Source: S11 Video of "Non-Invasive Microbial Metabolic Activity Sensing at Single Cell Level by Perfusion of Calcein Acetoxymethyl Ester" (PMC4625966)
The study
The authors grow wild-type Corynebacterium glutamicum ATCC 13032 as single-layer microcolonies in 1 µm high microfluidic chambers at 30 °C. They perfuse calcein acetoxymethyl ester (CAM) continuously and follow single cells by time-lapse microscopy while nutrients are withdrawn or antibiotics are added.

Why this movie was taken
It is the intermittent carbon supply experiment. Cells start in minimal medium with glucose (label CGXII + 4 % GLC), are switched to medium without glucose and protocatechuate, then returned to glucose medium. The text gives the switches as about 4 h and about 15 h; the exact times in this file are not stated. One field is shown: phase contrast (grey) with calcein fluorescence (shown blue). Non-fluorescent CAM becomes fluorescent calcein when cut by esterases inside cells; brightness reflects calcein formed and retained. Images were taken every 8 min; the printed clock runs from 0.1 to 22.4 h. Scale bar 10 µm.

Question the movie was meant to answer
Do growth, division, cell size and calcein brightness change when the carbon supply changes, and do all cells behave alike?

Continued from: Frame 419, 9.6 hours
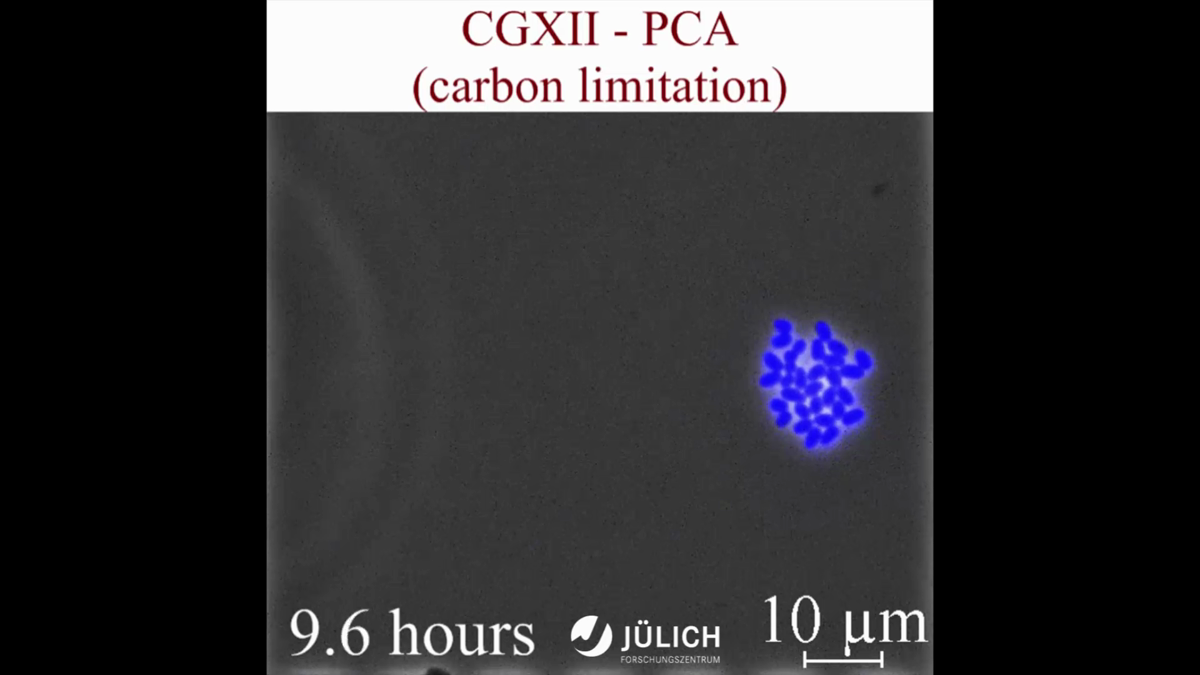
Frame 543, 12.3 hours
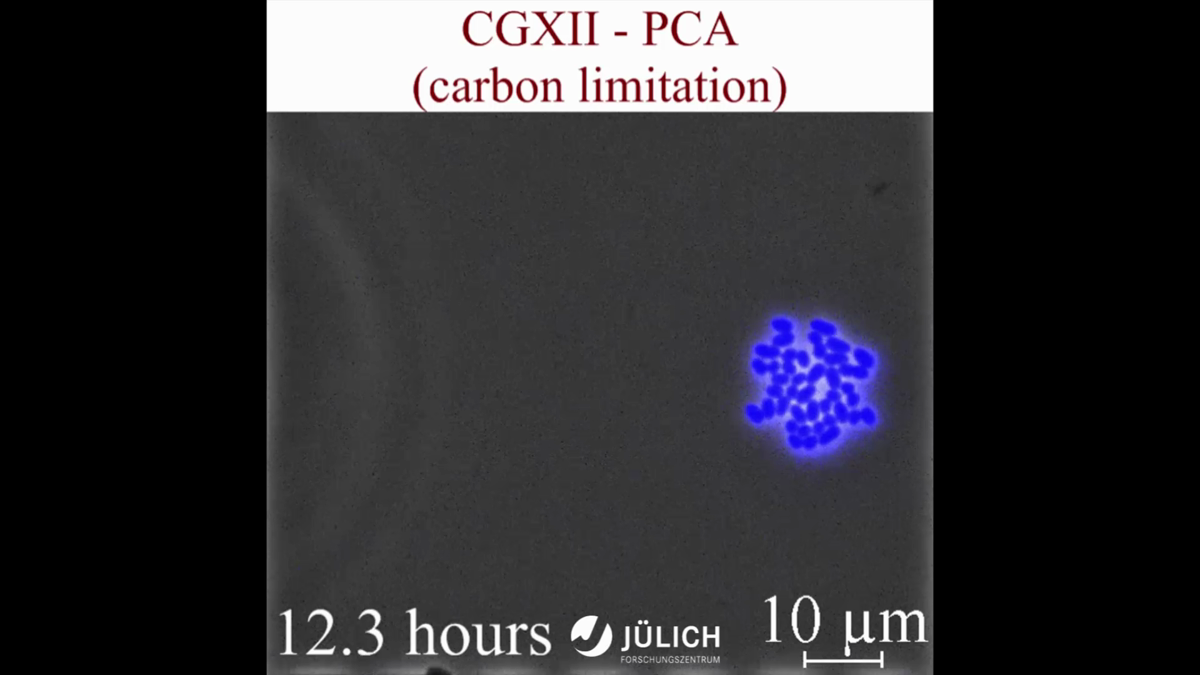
The starved colony resumes slow, uneven growth and division, from about thirty cells to slightly more than forty in 2.7 h, while total cell area rises by only about 20%, nearly all of it after 10 h. The pause before this was a lull, not a permanent arrest. The outer lower-right cell splits by 10.3 h and the bottom cells by 10.9 h, then left-flank cells between 11.2 and 12.3 h, and a right-flank cell by 12.0 h. Some central cells and the top pairs stay undivided, and the upper-right top cell lengthens to about 3 µm while many newborns are only 1.5 to 2 µm. Leftover chromosome copies alone therefore look insufficient. Reserves or a continuous trickle of carbon probably pay for growth, the trickle being likelier this long after the switch; acetate released when esterases cut CAM is one speculative source.

Calcein is still saturated in every cell, so no lysis or dye loss is evident. The glow around the colony strengthens, suggesting that dye keeps accumulating above the display limit, though more closely packed cells or some exported calcein could contribute.

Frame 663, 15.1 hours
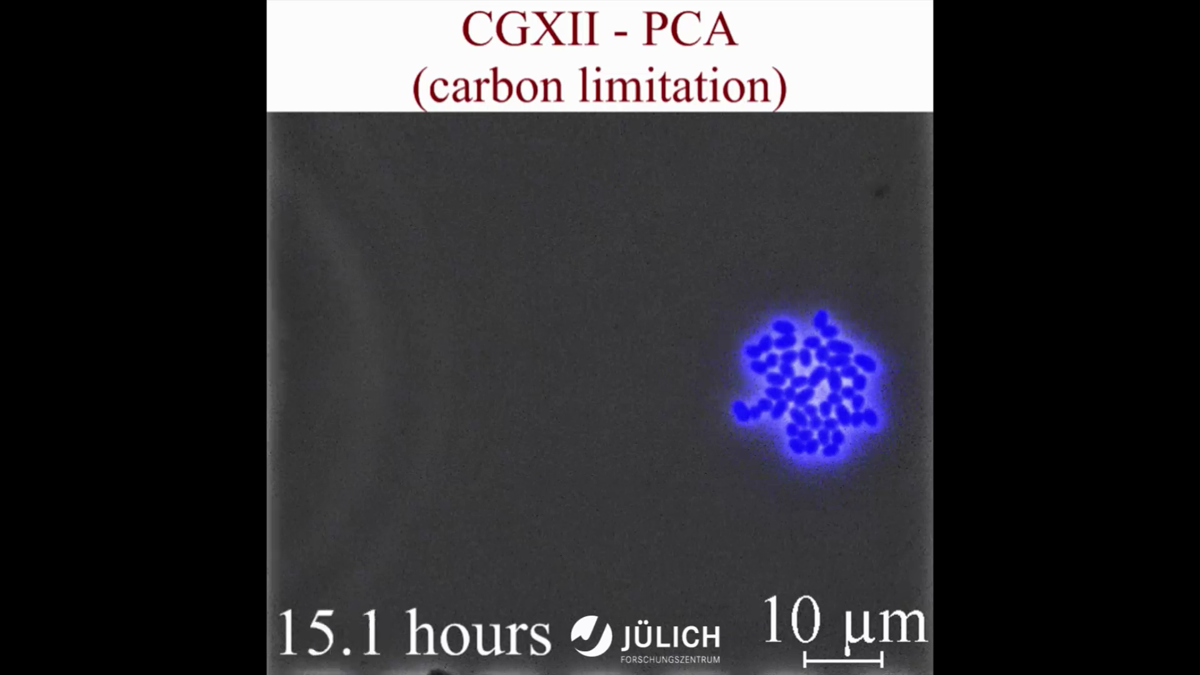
The colony still divides without glucose, but only a minority of cells take part: it grows from slightly more than forty cells to roughly the high forties in 2.8 h, where on glucose each cell divided in under two hours. Growth is also running down, with total cell area up only about 10% over the interval and flat after about 14.3 h. The long upper-right top cell noted earlier snaps into an angled pair by 12.8 h, an upper left-flank cell splits by 13.7 h and a lengthened cell at the bottom edge by 14.1 h. The paired rods at the upper left and the upper-right flank rod stay undivided throughout. Many cells are now stubby, about 1.5 to 2 µm long, so division still shares out biomass with little replacement. Differences in reserves, or in size and chromosome number at birth, probably decide who divides.

Left-flank cells also swing outward, the lower group by 14.5 h, probably as neighbours push on cells still joined at their ends.

Calcein stays at the display limit in every cell and the surrounding glow widens further, consistent with continued esterase cleavage and retention but not proof of either rate. No cell visibly loses dye, so all appear intact after about eleven hours without glucose.

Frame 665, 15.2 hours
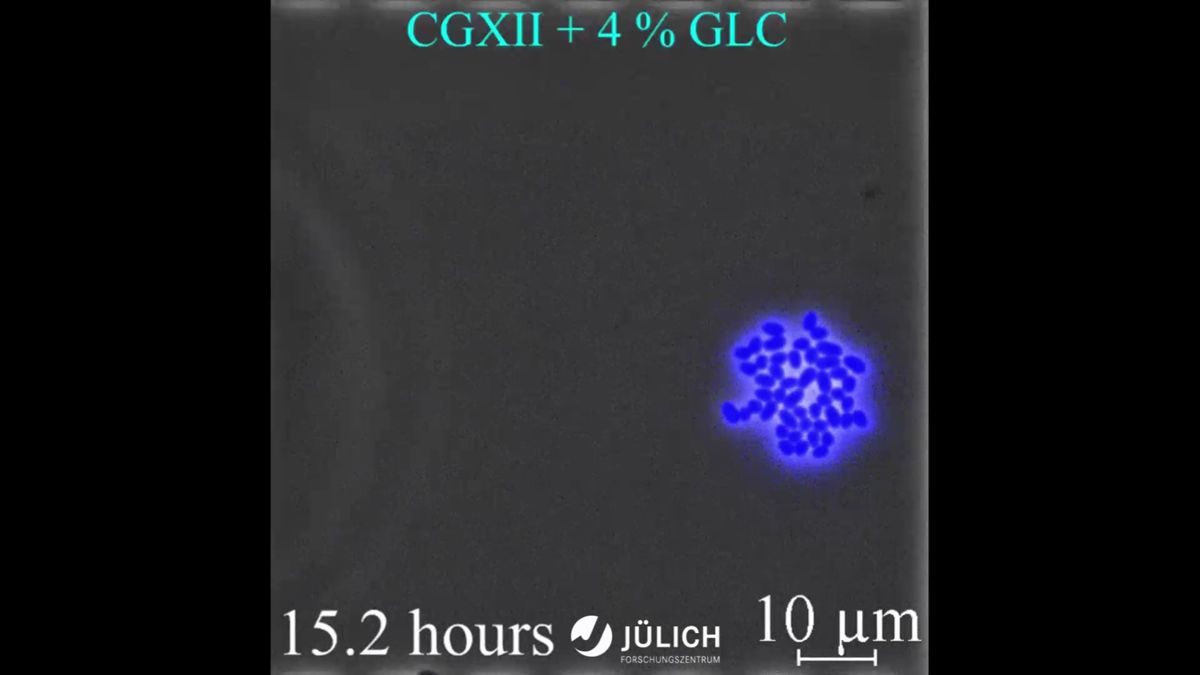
The starved cells show no response yet to the return of glucose announced by the medium label. The roughly high-forties cells keep their stubby lengths, angled pairs and contacts, and the whole colony shifts with the debris, so this is stage or image registration rather than cell movement. Nothing in the surrounding medium has changed either, so the new medium may not have reached the chamber. At 0.1 h, about one imaging step, even the earlier glucose growth rate would add only a few percent of a cell length, so this cannot be called a lag. In other work, *C. glutamicum* takes up glucose mainly through a phosphotransferase system driven by phosphoenolpyruvate, so uptake could restart before wall synthesis does.

Calcein stays at the display limit in every cell, with no visible dye loss. Two opposite effects are now possible. Restored energy-driven export would dim the cells, helped by growth dilution, whereas companion colonies kept on glucose brightened briefly when their medium was changed. Saturation would hide the first part of any decline and all of any rise.

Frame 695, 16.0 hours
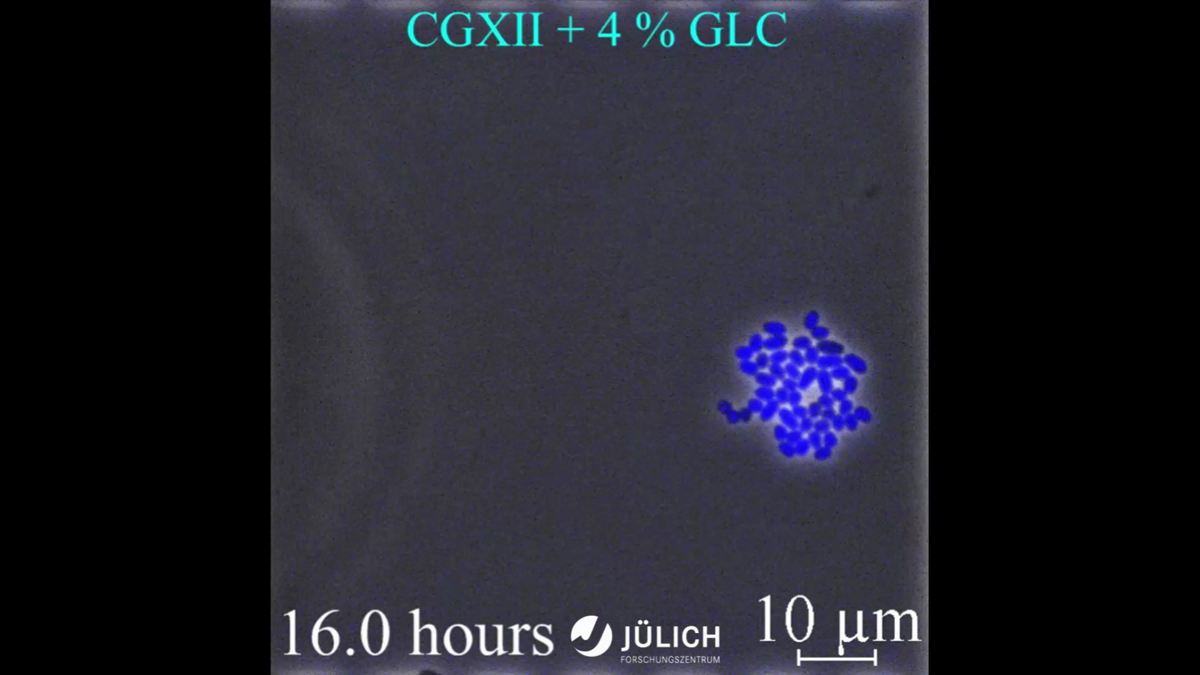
Some cells now lose calcein quickly as the glucose medium reaches them, as expected if refuelling restores energy-driven export. The empty chamber gains a faint signal at 15.7 h, about 0.4 h after the label changed, and reaches the level already present in companion chambers fed glucose throughout, whatever their colony size. The incoming medium therefore probably carries it, as CAM hydrolysed outside cells, and it dates the real exchange better than the label does. The colony glow shrinks at the same time, so total dye was probably falling before individual cells left saturation. The outer left-flank cells, the topmost pair and the long upper-right rod dim clearly by 15.8 h, followed by several lower-right cells by 16.0 h. Total cell area rises by less than a tenth, so growth dilution cannot explain such rapid losses. A gap in CAM supply is also unlikely, because iron-starved companion colonies brightened at the same medium change, and less cleavage would not remove dye already made.

Dim and bright cells touch, which argues against a uniform drop in CAM or focus. The dim cells keep their phase-dark bodies, and the outermost left-flank cell divides by 15.7 h before its daughters darken, so lysis is unlikely. Cells therefore respond unevenly, perhaps because reserves or transporter levels differ.

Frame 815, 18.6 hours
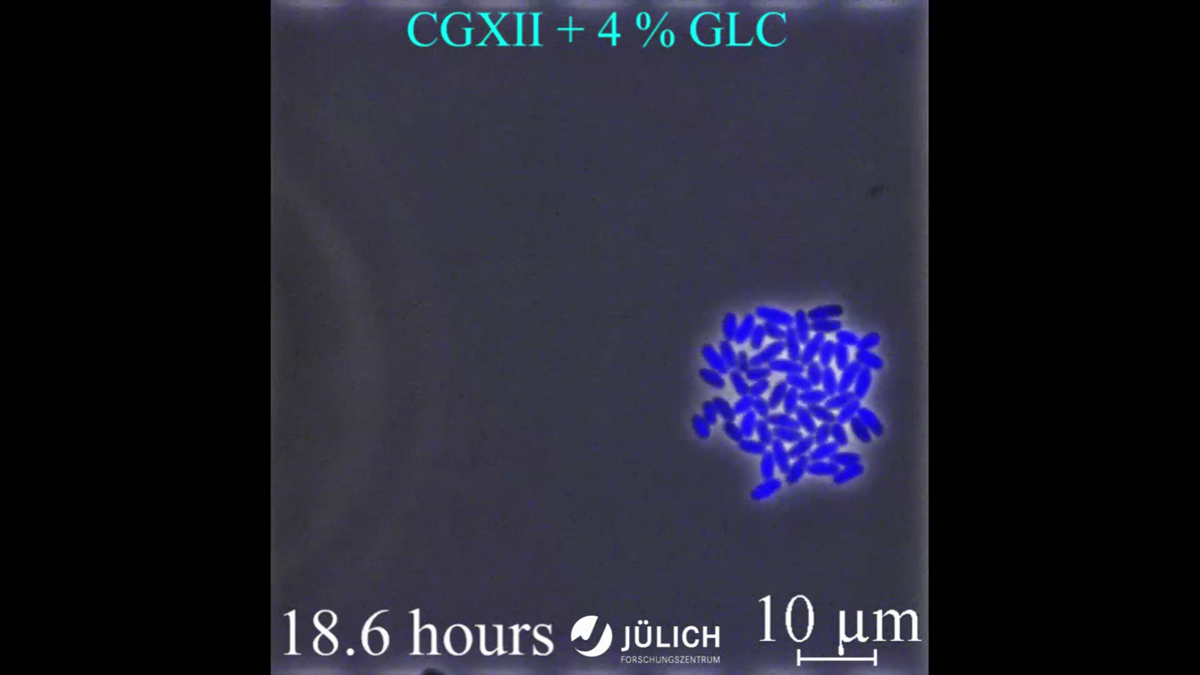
The colony resumes growth on glucose gradually, rebuilding cell length before it divides much. Total cell area rises about 12% between 16.0 and 16.8 h and a further tenth by 17.6 h, then by about half in the next hour, so the glucose growth rate returns only about two hours after the new medium arrived. Cells look stubby until about 16.8 h, then elongate visibly throughout the colony. By 18.6 h most are about 2.5 to 3.5 µm long, some over 4 µm. The colony spreads from about 20 to 26 µm across, while cell number rises only to about sixty-five. Starved, undersized cells probably must restore ribosomes and mass before committing to division, the reverse of their earlier reductive rounds. A companion carbon-starved chamber took several hours longer, so this timing is not fixed.

The calcein drop at 16.0 h was transient in most of the affected cells: the upper-right rod and lower-right cells are bright again by 16.4 h, while the outer left-flank group stays dim. A brief burst of export, overtaken by CAM from the new medium, would fit; a lasting rise in export would fit only the cells that stayed dim. From about 17.3 h, top and flank cells dim more gradually as they lengthen, fitting growth dilution, perhaps with export. Most others remain saturated, so responses still differ.

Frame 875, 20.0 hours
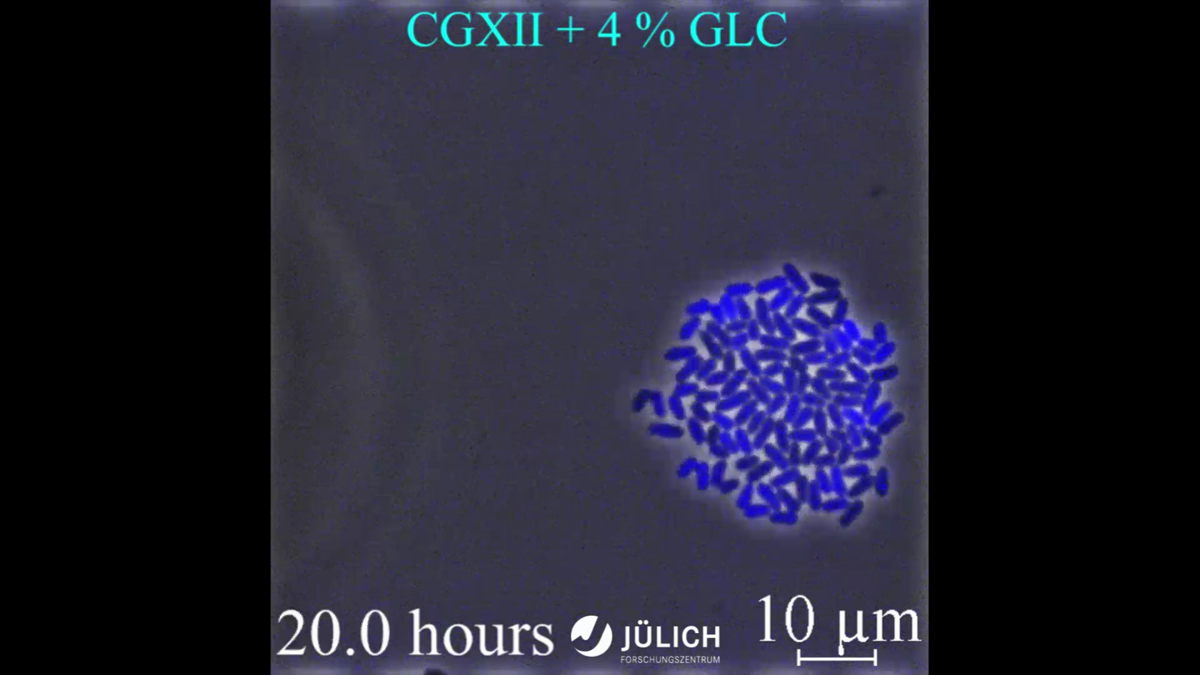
The refed microcolony is growing at full pace on glucose, with cell number catching up with mass. Total cell area gains about 1.75-fold in 1.4 h, while number roughly doubles, from about sixty-five cells to about 130; the colony spreads from about 26 to 33 µm across and most cells stay 2 to 4 µm long. Mass now doubles in about 1.7 h, within the pre-starvation range, so most cells have regained the capacity to make wall and divide. The dim outermost left-flank cell, for example, lengthens from 19.0 h and splits by 19.7 h.

Calcein falls gradually through nearly the whole colony, clearly from about 19.3 h, centre as well as edge. Doubling volume would roughly halve old dye, so dilution outpacing new formation can explain much of it; restored export may add to this. It does not mean metabolism is weakening. Cells again differ: a bright upper-left pair splits only by 20.0 h, fitting slower dilution, whereas the dim top cell had divided by 18.8 h. Inherited dye probably also contributes.

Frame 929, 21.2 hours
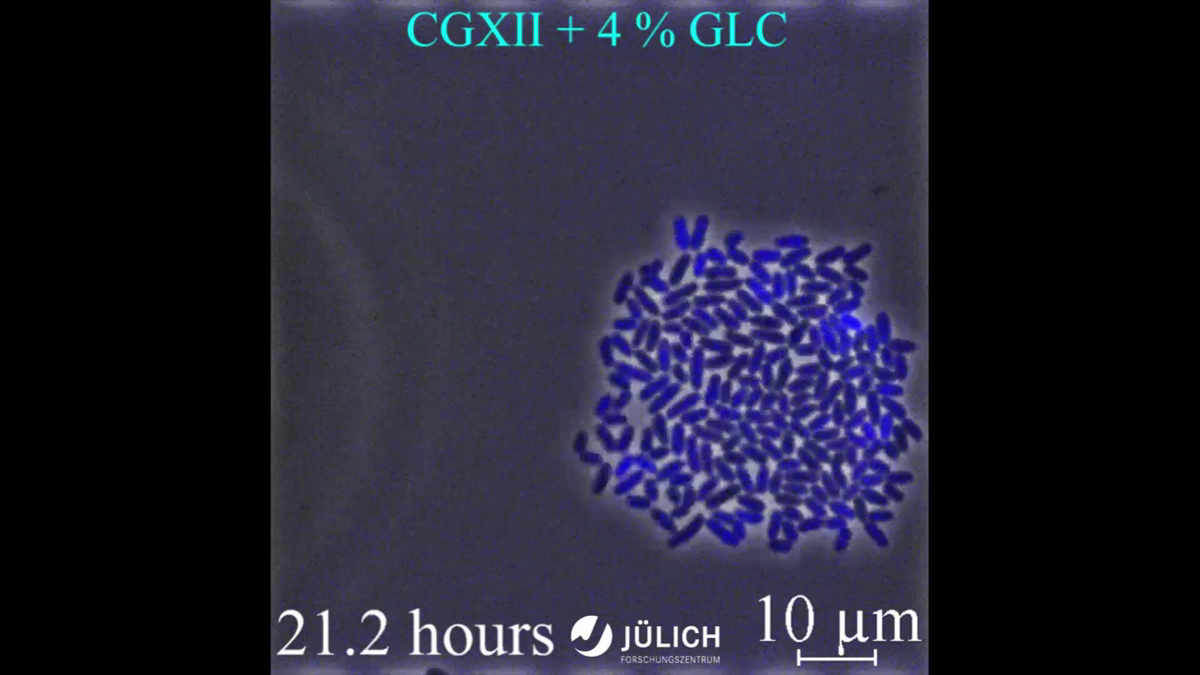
The refed colony sustains near-exponential growth on glucose: it spreads from about 33 to 44 µm across in 1.2 h, and total cell area gains about 1.7-fold. Cell number rises in step, from about 130 to roughly 230, while most rods remain 2 to 4 µm long. Mass doubles in about 1.5 to 1.6 h, within the pre-starvation range. Cells divide in the centre as well as at the edge, so glucose probably reaches the whole single layer.

Calcein keeps fading across the colony. Growth of this size would cut old dye to about 60%, so dilution could explain much of the loss, although export cannot be excluded. One bright lower-left rod stays undivided from 20.4 to 20.9 h while its neighbours dim, then forms an angled pair by 21.2 h; slow growth probably preserved its dye. A cluster on the upper-right flank also stays bright, so differences in dye, growth or efflux persist between neighbours well after glucose returned.

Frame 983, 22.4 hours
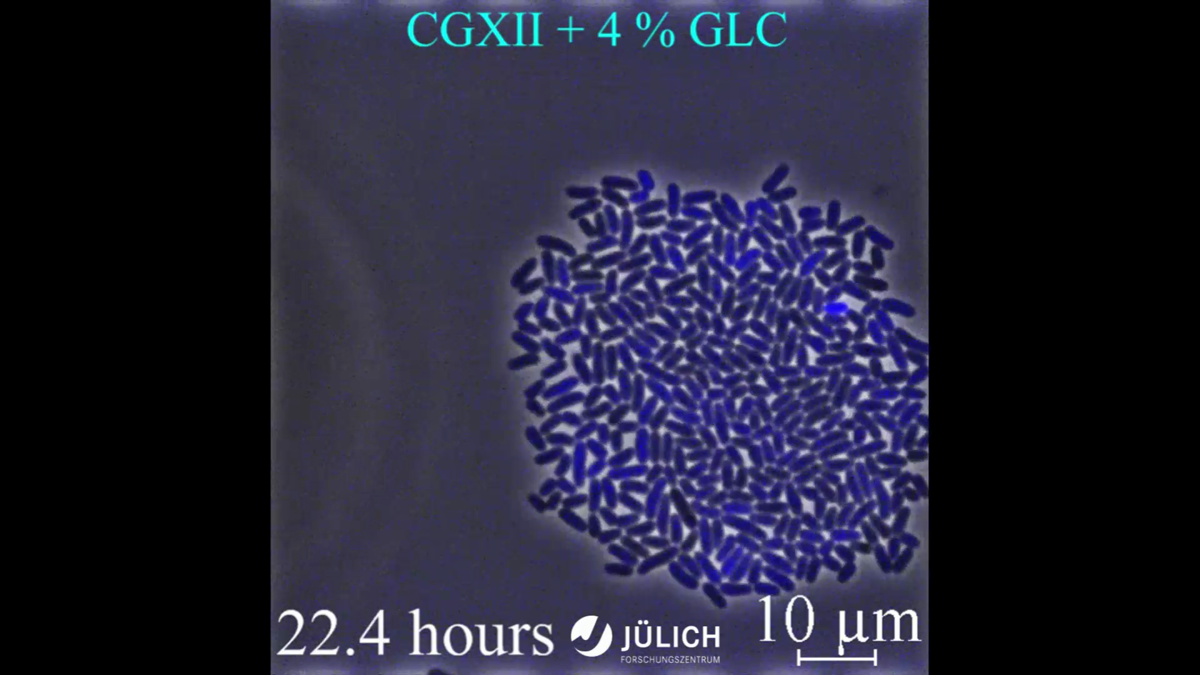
The refed microcolony keeps growing at the same pace or slightly faster on glucose. It spreads from about 44 to at least 55 µm across in 1.2 h and now runs past the right edge of view. Visible cell area gains about 1.8-fold, while cell number rises from roughly 230 to about 400 or more and rods stay 2 to 4 µm long. Division in the centre shows no sign of glucose limitation.

Calcein becomes dimmer and more even across most cells, again consistent with dilution. The bright upper-right cluster I cited as a lasting difference has mostly faded, leaving one brilliant rod whose brightness holds near the display limit and whose length stays about 3 µm for the whole 1.2 h, without division. Its neighbours dim as the colony expands, so it probably retains dye because it is not growing. It could be dormant, or dead but sealed, and weak export is also possible. Companion colonies also end with a few such brilliant cells. Conversely, a nearly dark rod, 5 µm or longer, in the lower colony stays undivided from 21.7 h, so low calcein need not mean rapid division; leakage or strong export could explain it.

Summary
*C. glutamicum* rods turn glucose into energy and new wall, lengthen, then split abruptly into angled daughters. On glucose, two cells became eight by 3.7 h, cycling in roughly 1.3 to 1.7 h. After carbon withdrawal, by 3.9 h, growth stalled for about an hour, then resumed at roughly a third of its rate and ran down, pausing near 9.2 to 9.9 h and flat after about 14.3 h. Division outran it: the colony reached about thirty cells by 8.9 h and the high forties by 15.1 h, while rods shrank from about 4 to 1.5–2 µm. Glucose medium was labelled from 15.2 h and probably reached the cells near 15.7 h. Cells rebuilt length slowly, regained full growth by about 18 h, then doubled about every 1.4 to 1.7 h, reaching about 400 cells or more, mostly 2–4 µm long, by 22.4 h.

Esterases make calcein, while export and growth dilution lower it. Calcein rose within 0.2 h of withdrawal and stayed at the display limit through starvation. It dipped in some cells near 16.0 h, mostly recovered, then faded as growth resumed. Companion colonies that kept glucose but lost iron or protocatechuate showed the same initial rise, which faded within about an hour. The first rise is therefore mainly an effect of changing medium, perhaps fresher CAM; its persistence follows carbon loss, through lost dilution, weaker export, or both.

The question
The movie answers this partly. Growth, division, size and calcein all change with carbon supply: compare well-labelled rods at 3.0 h, short saturated cells at 9.6 h, and long, dim, numerous cells at 22.4 h. Growth stalled quickly but returned, division never stopped for long, and recovery was delayed. Cells do not behave alike: sisters differ in calcein from 1.7 h, division timing spreads during starvation, dim and bright cells touch at 16.0 h, and one brilliant rod persists at 22.4 h.

Why calcein changes stays unresolved, because brightness does not separate cleavage, export, dilution and CAM supply. Saturation also hides differences during starvation. This is one colony; a companion carbon-starved chamber also kept dividing slowly with saturated calcein but recovered later, and a colony losing only protocatechuate kept growing, so glucose loss is what slowed growth.

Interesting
First, starved cells kept dividing while shrinking: number rose nearly sixfold, but total cell area only about 2.8-fold. This species holds at least two chromosomes per cell even when starved (PMC5461407), so running down spare copies is unlikely to be the whole answer; trace carbon or reserves other than glycogen, which is not a long-term store here (PMC3755335), probably paid for new growth. I am confident of the shrinkage, not the cause. DNA labelling, glycogen-deficient mutants and starvation without CAM would test it.

Second, some cells dimmed by 16.0 h, soon after refeeding, and most rebrightened by 16.4 h, though neighbours stayed bright. This could reflect a brief, uneven burst of export. A CAM gap is less likely, because iron-starved companion colonies brightened at the same switch. I am fairly sure of the event, unsure of the cause. Unsaturated imaging, a glucose-to-glucose switch and an export inhibitor would separate these.

Third, one brilliant 3 µm rod showed no growth as neighbours dimmed, and a nearly dark rod of 5 µm or more stayed undivided from 21.7 h. The first could be dormant or dead but sealed; the second leaky or strongly exporting. Confidence is low with two cells. Longer tracking, propidium iodide and many colonies would help.

